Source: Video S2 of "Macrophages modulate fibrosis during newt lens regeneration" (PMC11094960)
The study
The authors made a transgenic line of the Iberian ribbed newt, Pleurodeles waltl, meant to label macrophages, and used it in work on the role of these cells in lens regeneration after lens removal.

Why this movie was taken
It is part of the characterisation of the new line, not of the eye experiments. A living F1 larva carries eGFP driven by the zebrafish mpeg1 promoter (green; intended to mark macrophages, including microglia in the brain). Glucan-encapsulated siRNA particles (GeRPs) containing rhodamine (red) were injected into the brain ventricle, and filming began right after. There is one main fluorescence panel showing the brain area; a small inset at lower left, labelled "Intraventricular injection", gives an overview. The white arrow was added by the authors to mark a place of interest. Total imaging time is 5 min; the frame interval is not given, and there is no running clock or scale bar in the frames seen. The file has 234 frames, only about 42 of them distinct, so images repeat.

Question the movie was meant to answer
How do the green cells behave in relation to the red particles in the minutes after injection?

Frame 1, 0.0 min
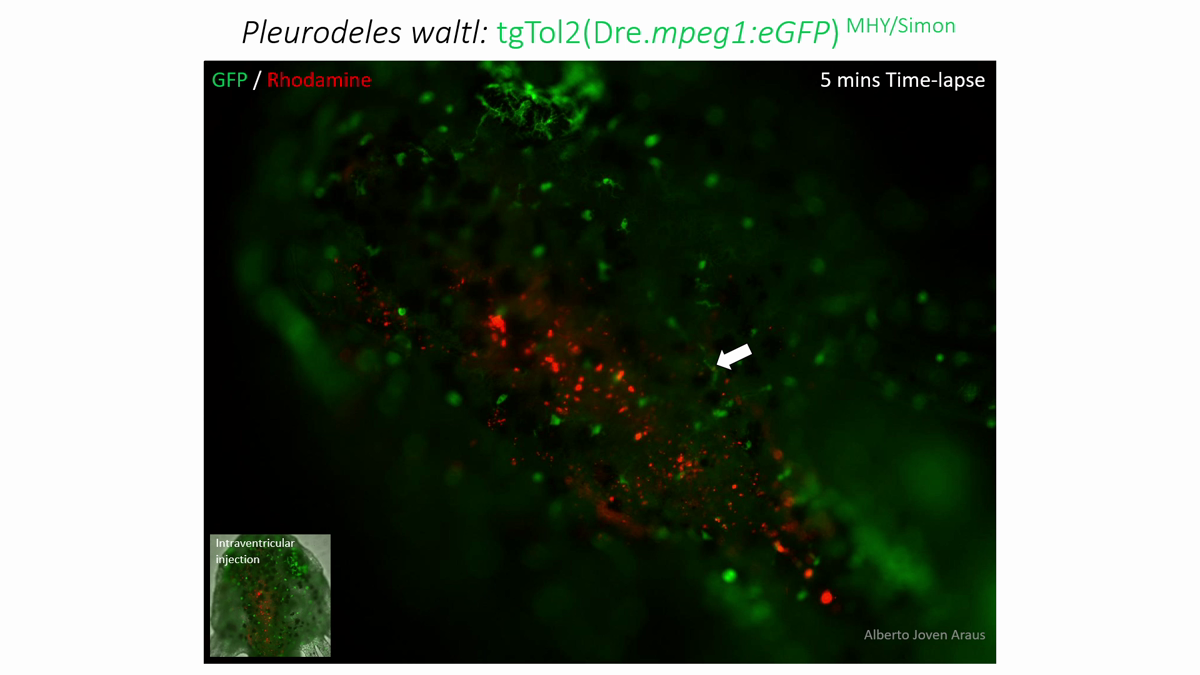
The larva's brain macrophages are facing a sudden load of foreign particles in the ventricle, the fluid-filled cavity within the brain. The mpeg1 promoter drives eGFP in cells intended to be macrophages, including microglia, the brain's resident phagocytes. In other vertebrates, such cells probe their surroundings with motile processes, migrate toward debris or injury, and engulf particles into phagosomes. GeRPs suit this test because their shells are β-glucan, which mammalian phagocytes recognise through receptors such as Dectin-1; whether newt cells use an equivalent is not tested here. The experiment asks whether labelled cells approach, contact or take up the rhodamine cargo within minutes.

At the start, the particles form an elongated band, probably following the ventricle, with dense clumps among fine, scattered puncta. Most GFP-positive cells are separate and compact or short-branched, scattered around and among the particles, so some need travel little to reach them. A group of highly branched cells lies away from the band; these may be macrophages in another tissue layer, such as the skin, where zebrafish mpeg1-positive cells include branched, putative Langerhans cells (PMC7237208). Some GFP and rhodamine signals already coincide: in one body within the band, in a few tiny spots among the fine puncta, and at the authors' arrow, where a thin GFP-positive process bends at a faint mixed spot and sends a fine branch beyond it. A dim GFP-positive body also borders the largest clump. Overlap in this widefield view cannot separate uptake from cells lying above or below particles. One frame cannot show movement, so this is the baseline.

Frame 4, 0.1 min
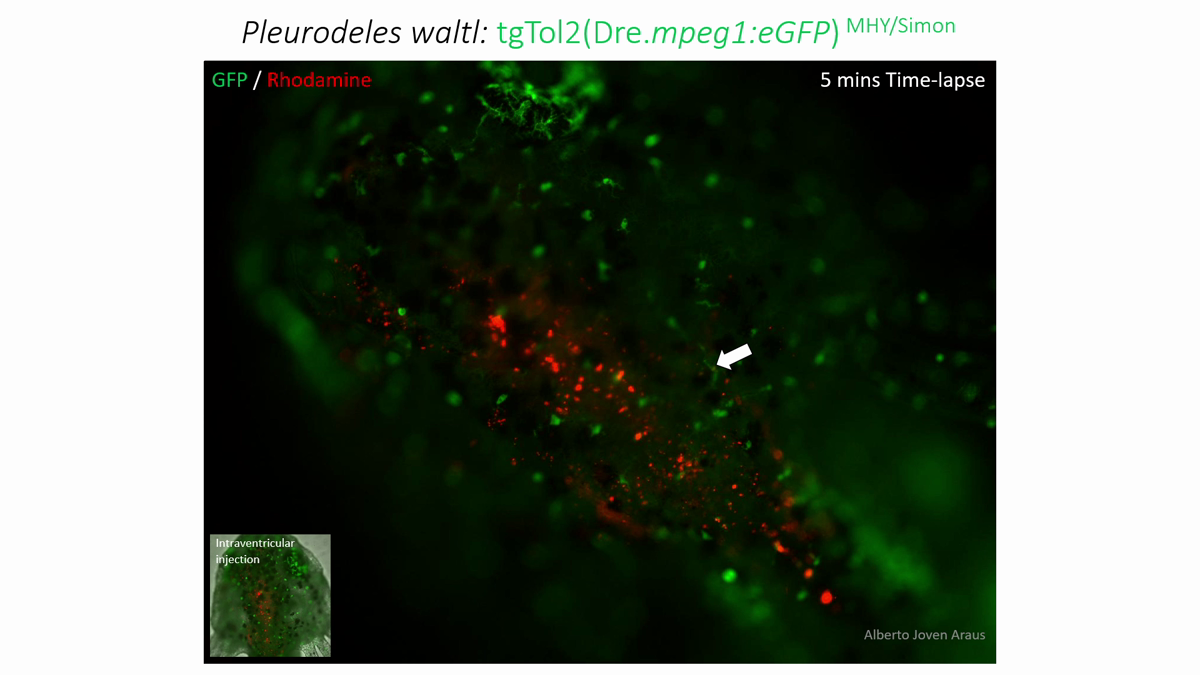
The macrophages and the injected particles cannot yet be judged for movement, because the recording is still showing its first time point. GFP-positive cells beside the ventricular band, the thin process at the arrow, and the rhodamine clumps and puncta are all exactly where they began, as expected of one exposure held on view. This stillness therefore says nothing about whether ventricular fluid carries particles or whether cells are probing.

The pace to expect is slow but not negligible. In the zebrafish spinal cord, patrolling microglia travel about 1.5 µm per minute, and their processes extend and retract over minutes (PMC4553390). Uptake remains untested.

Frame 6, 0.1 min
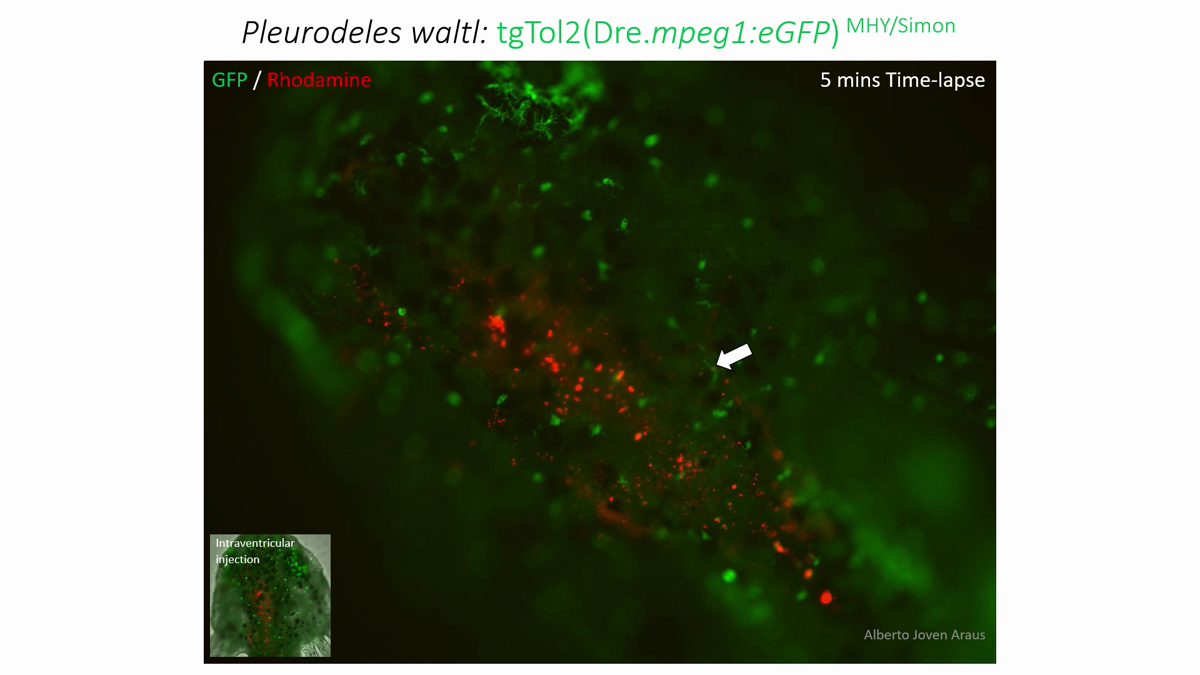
The macrophages and their particle load are still seen at the same first time point, so no behaviour can be read from their unchanged positions. The thin process and mixed GFP and rhodamine spot at the arrow, the short-branched cells and the rhodamine clumps are identical to the opening view. The background brightens evenly, even in the dark area outside the head, so this is an imaging or encoding effect and not mpeg1 promoter activation or rhodamine spreading through the tissue. New eGFP would in any case take far longer than seconds to be made and mature.

Whether the particles are free in the fluid, settled on the ventricle wall or held by cells is therefore still open.

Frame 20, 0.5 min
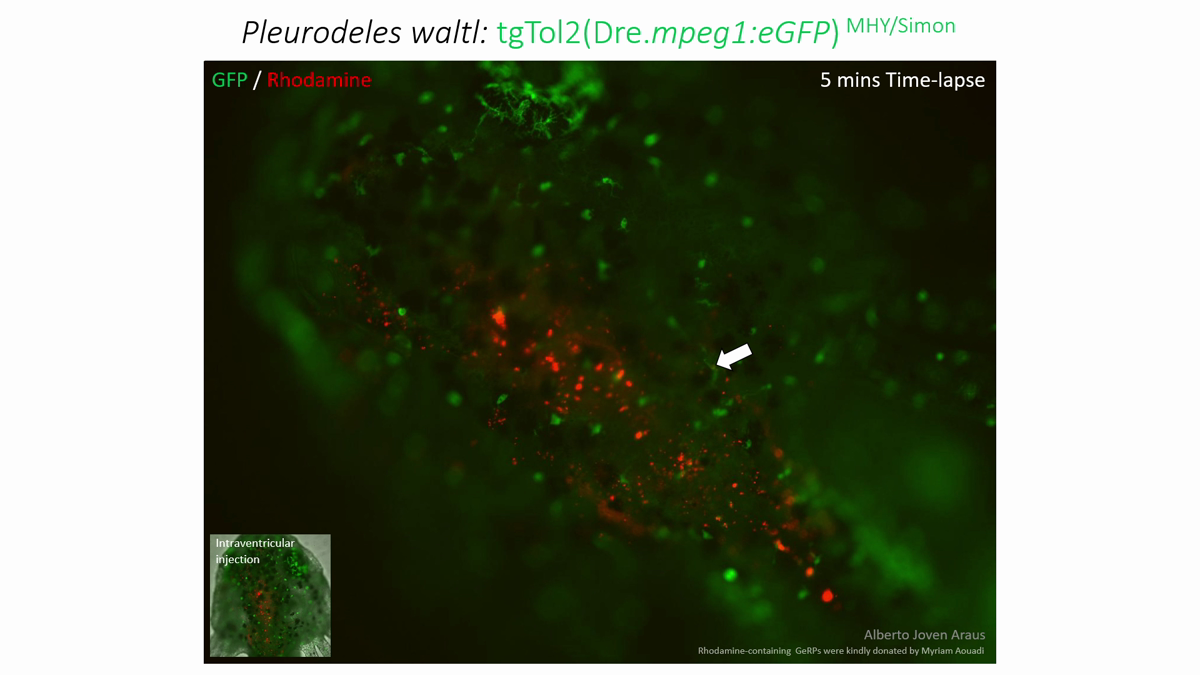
Some of the particle load is now shifting in the ventricle, while the macrophages around it mostly hold their positions. At the second time point the large rhodamine clump near one end of the band is more compact and has shifted toward the dim GFP-positive body at its border, which it now partly covers; that body itself has not moved. In the central band, a bright punctum has moved by roughly its own width toward the GFP-positive body that already overlaps rhodamine. Most other particles move little, so a shift of the whole head cannot explain this.

Ventricular fluid is a likely mover: motile cilia drive it in Xenopus tadpoles, and heartbeat contributes in early zebrafish larvae (PMC3848805, PMC4915066). Pulling by a cell is not seen, though the GFP-positive body beside the clump could be touching it. At the arrow, the mixed spot stays at the bend of the GFP-positive process, and the fine branch beyond it is slightly less extended or less in focus.

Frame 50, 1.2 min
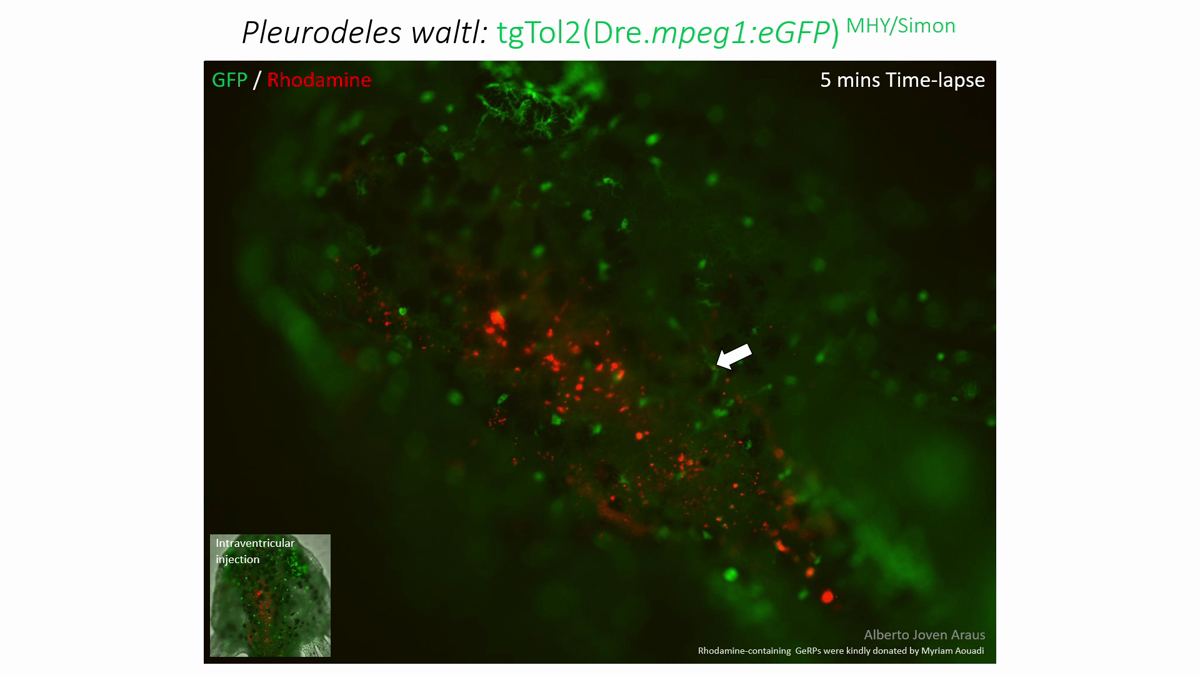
A loose particle sweeps past a macrophage without being kept, while the cells around it stay in place. The bright punctum in the central band advances step by step toward the GFP-positive body that carries rhodamine, lies against it in the image at about 1.0 min, and is probably the one on its far side by 1.2 min, several particle widths along the same path. If the two were at the same depth, contact alone did not capture it. The body and its own rhodamine do not follow.

The large rhodamine clump swells from a narrow form into a broader, lobed one over the fixed GFP-positive body at its border. A separate bright punctum shows up beside the clump late in the interval and is gone by the end, as expected of a loose particle carried through the focal plane. In Xenopus tadpoles, beads free in ventricular fluid move tens to hundreds of micrometres per second (PMC3848805), so particles that can be followed over about 15 s between images are probably slowed near the wall or loosely tethered. Most fine puncta hold their positions; one small spot with both GFP and rhodamine has shifted slightly among them. At the arrow, the mixed spot and its branch show no further clear change.

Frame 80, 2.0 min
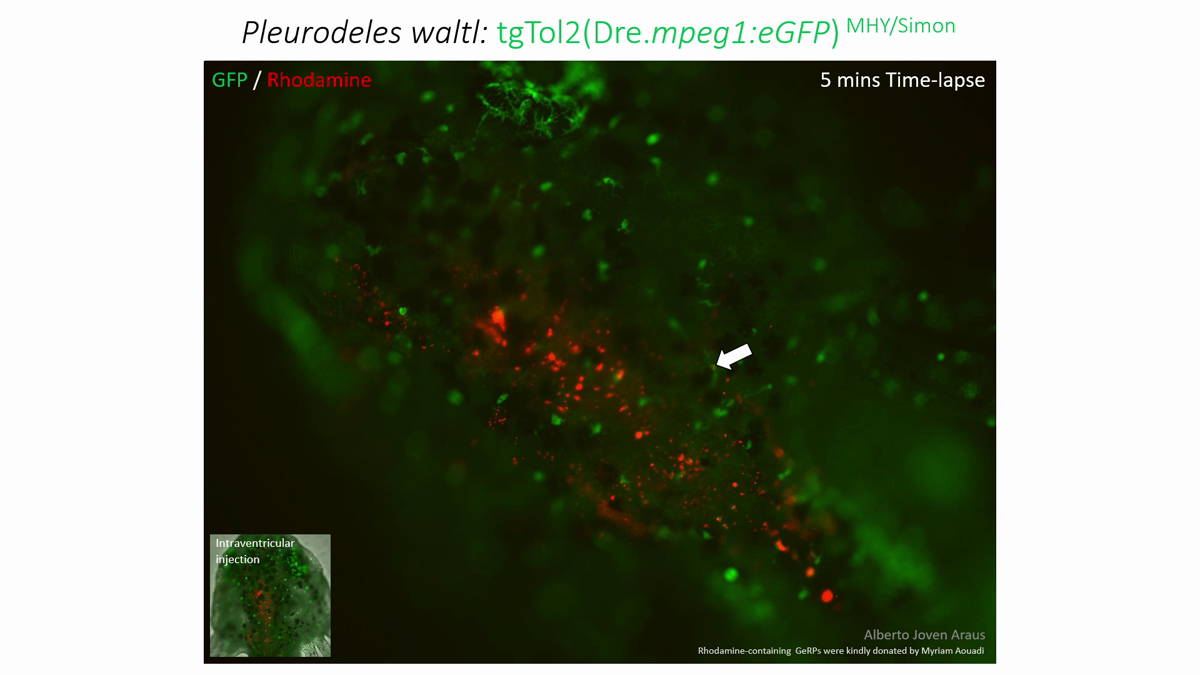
The injected particles are still being disturbed locally, and the macrophages have not visibly moved toward them. The brightest core of the large rhodamine clump stays near the GFP-positive body that it overlaps, while the separate lobes beside it lose their outlines and merge, from about 1.5 min, into a hazy, fan-shaped smear that is still there at 2.0 min. The clump is probably caught at one point, with its looser part swaying in ventricular fluid or tipping out of focus. The wall could hold it there, or that GFP-positive cell could, since it is close enough to be an anchor but may lie at another depth.

The bright punctum that passed the other GFP-positive body slows and settles beside another part of the band, as if it had caught on the wall or other particles. Among the fine puncta, the small mixed spot keeps creeping while single-label neighbours stay put, and its GFP and rhodamine move together, which fits a cell or process carrying a particle better than fluid drift. At the arrow, the outer part of the fine branch has drawn closer to the mixed spot, probably a retraction, though focus could contribute. Capture is still unproven.

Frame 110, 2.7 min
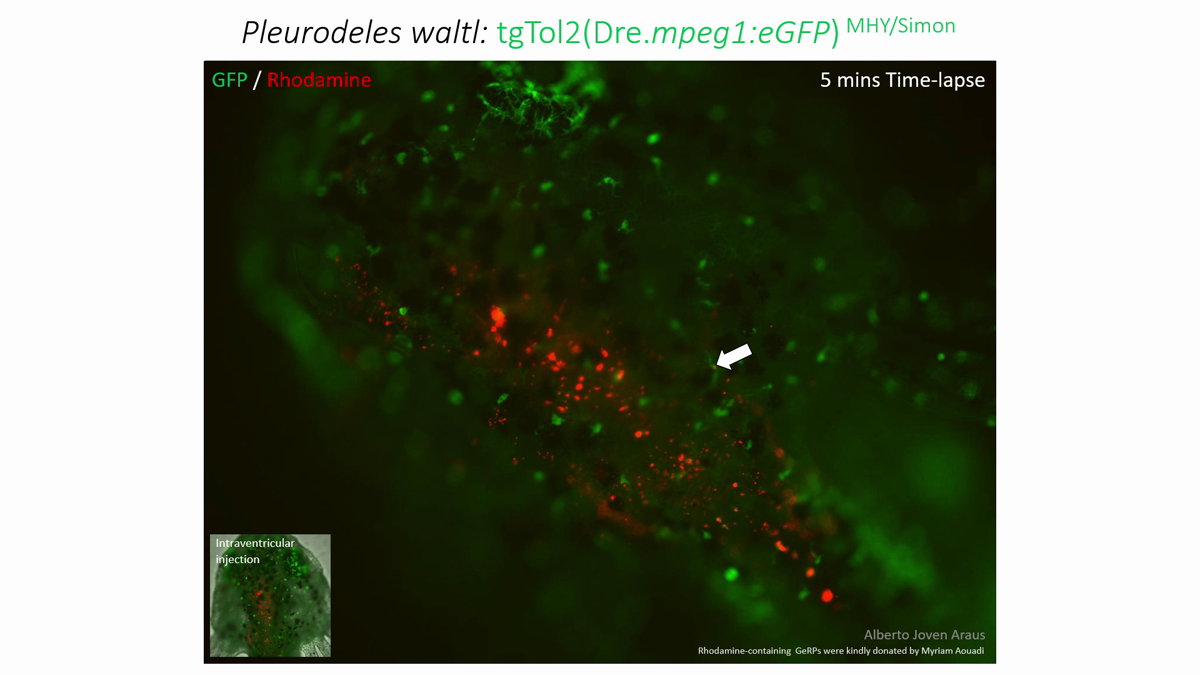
The macrophage process at the arrow now shows a stronger sign of holding a particle, while cell bodies still do not converge on the load. The rhodamine in its mixed spot brightens clearly between 2.0 and 2.5 min, although neighbouring puncta keep their brightness. The spot stays at the bend of the process, and the fine branch beyond it is short and forked. A particle drawn tighter against the process or turned into focus would explain this; a second particle is also possible. One short-branched cell between the band and the highly branched group lengthens a process over the same minute, so these cells do probe even while their bodies stay still.

The fan-shaped smear beside the large rhodamine clump shrinks by about 2.2 min and is gone by 2.5 min, when a few distinct puncta lie beside the core. The earlier merging was therefore reversible, and the loose particles probably swing in the fluid around a fixed core. Among the fine puncta, the small mixed spot continues its slow, steady creep. Its direction is sustained, as expected of transport by a cell, but a slowly rolling particle beneath GFP-positive tissue cannot be excluded.

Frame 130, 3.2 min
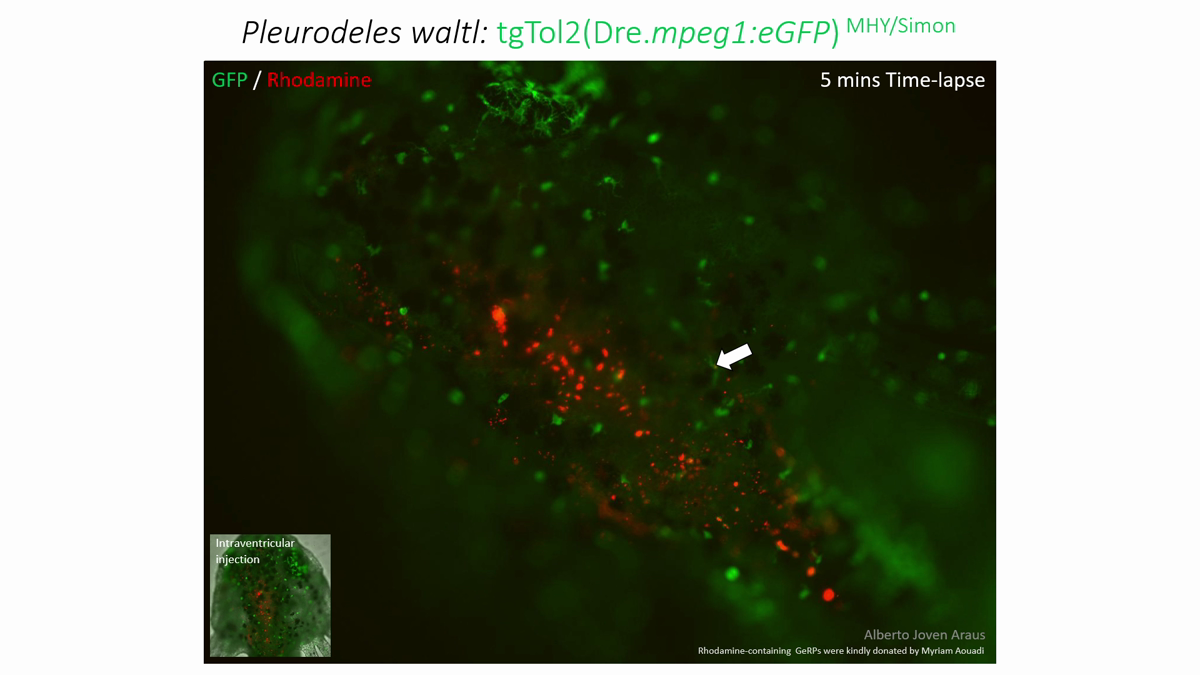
The macrophages still show no sign of converging on the particles, while the loose part of the load keeps being rearranged. The change is clearest in the central band: by 3.2 min, several rhodamine puncta near the large clump have separated into a different arrangement, and the loose puncta beside the clump's core have drawn in toward it. The fine puncta further along and the neighbouring GFP-positive bodies largely hold their places. Such patchy movement fits loosely held particles nudged by fluid among lodged ones, though small changes in focus may contribute.

The small mixed GFP and rhodamine spot among the fine puncta is an exception. By 3.2 min it has moved nearly three punctum widths from its starting place, its two signals still together. The GFP-positive body in the band keeps its rhodamine on one side as puncta nearby shift, which makes attachment or uptake somewhat more plausible but does not exclude a lodged particle at another depth. At the arrow, the branch beyond the mixed spot is now less than half its original reach, and the spot dims somewhat without moving. The process is probably retracting, with no inward transport of cargo yet.

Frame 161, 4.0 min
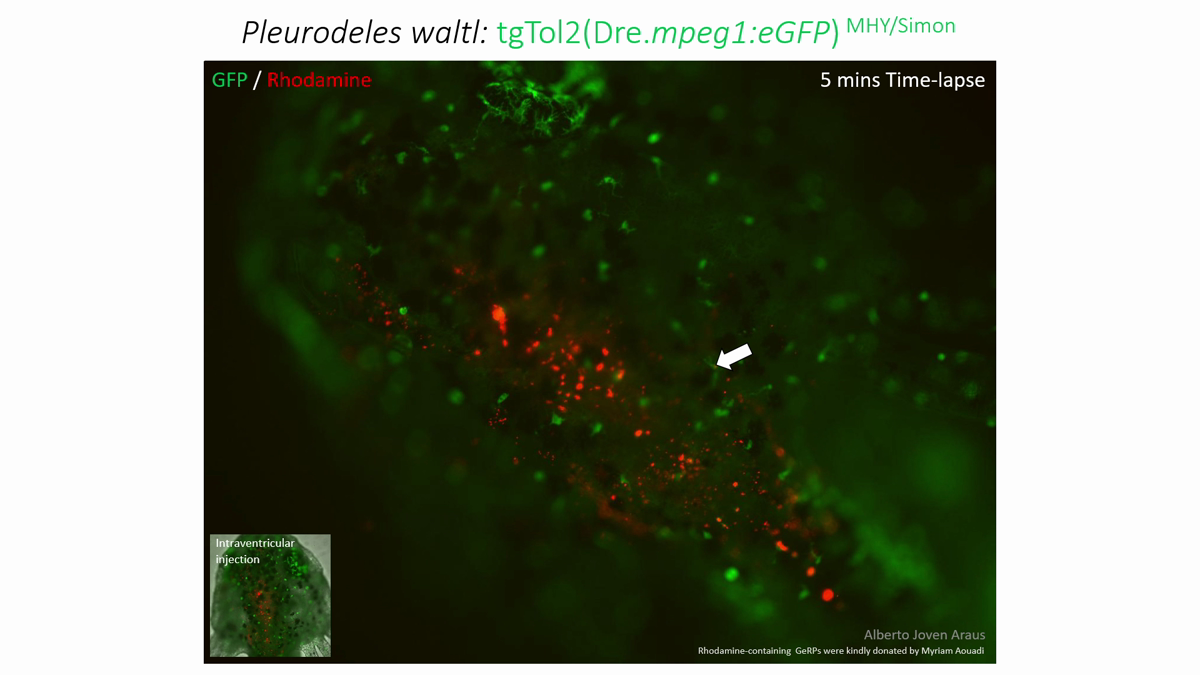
The macrophages remain at their posts but rework fine processes, and the particle load is again locally rearranged. The loose material beside the large rhodamine clump lines up into a short tail by about 3.5 min that persists at 4.0 min. The largest change comes at 4.0 min in the central band, where bulky puncta give way to thin streaks and a small three-lobed group forms not far from the GFP-positive body. No labelled cell travels with these particles, so a brief fluid movement or a slip from the wall is likelier than cell transport.

Between the band and the highly branched group, a fine forked GFP-positive process becomes visible beside a compact cell, and the short-branched cell that had lengthened one process has lost the stub opposite. Changes in opposite directions side by side suggest probing, with some contribution from focus. The small mixed spot among the fine puncta has stopped moving. At the arrow, the mixed spot stays at the bend of the process. In zebrafish spinal cord, microglia took on average 27 min to reach and engulf a dying neuron (PMC4553390), so the lack of convergence does not show that these cells ignore the particles.

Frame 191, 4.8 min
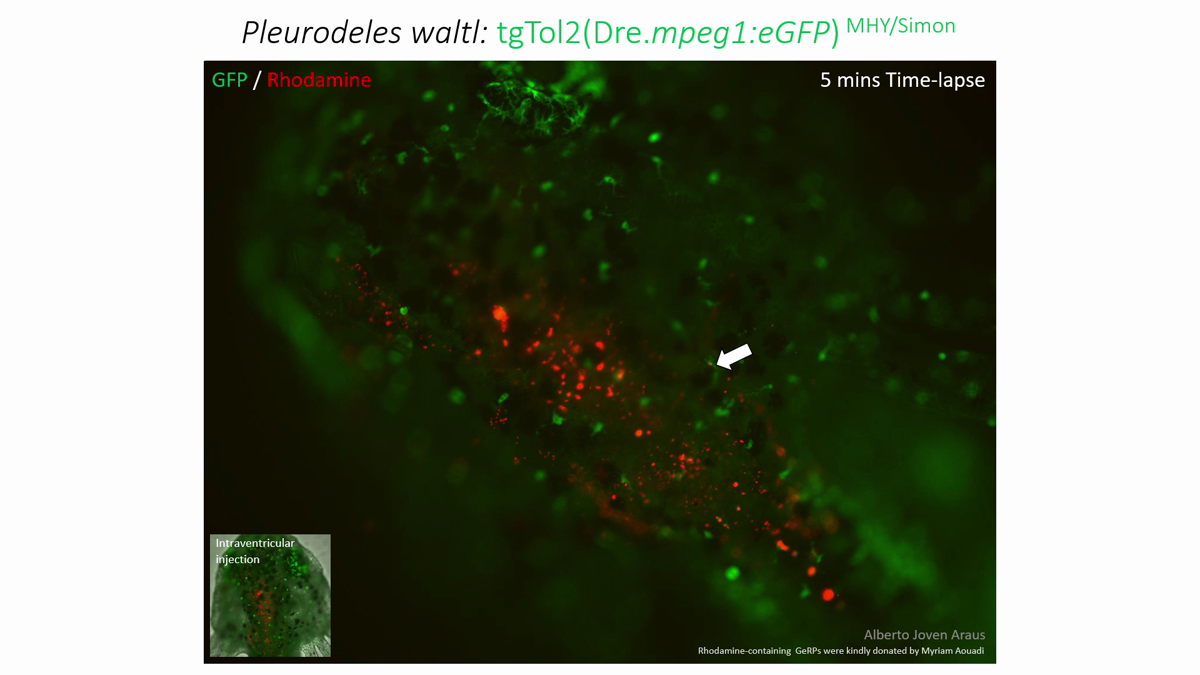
The macrophage process at the arrow now moves its mixed GFP and rhodamine spot, the clearest sign so far that a labelled cell is holding a particle. After keeping to the bend of the process until 4.0 min, the spot brightens and then, between about 4.2 and 4.5 min, shifts some two punctum widths away from the thicker segment into the short fine branch. It stays there at 4.8 min. The brightest GFP comes to lie with it, while nearby rhodamine puncta stay fixed, so the head has not moved and fluid would have to act on this particle alone. The process is probably handling a particle attached to it or inside it. The cell body cannot be identified, so the direction cannot be called inward or outward, and a loose particle slipping along the process remains possible.

Elsewhere the load is mostly quiet: the large rhodamine clump keeps its core and short tail over the GFP-positive body it overlaps, and most central puncta hold their arrangement until one at the band's edge starts to slide late in the interval. The GFP-positive body in the band keeps its rhodamine. No cell body migrates or rounds up, and engulfment is not demonstrated.

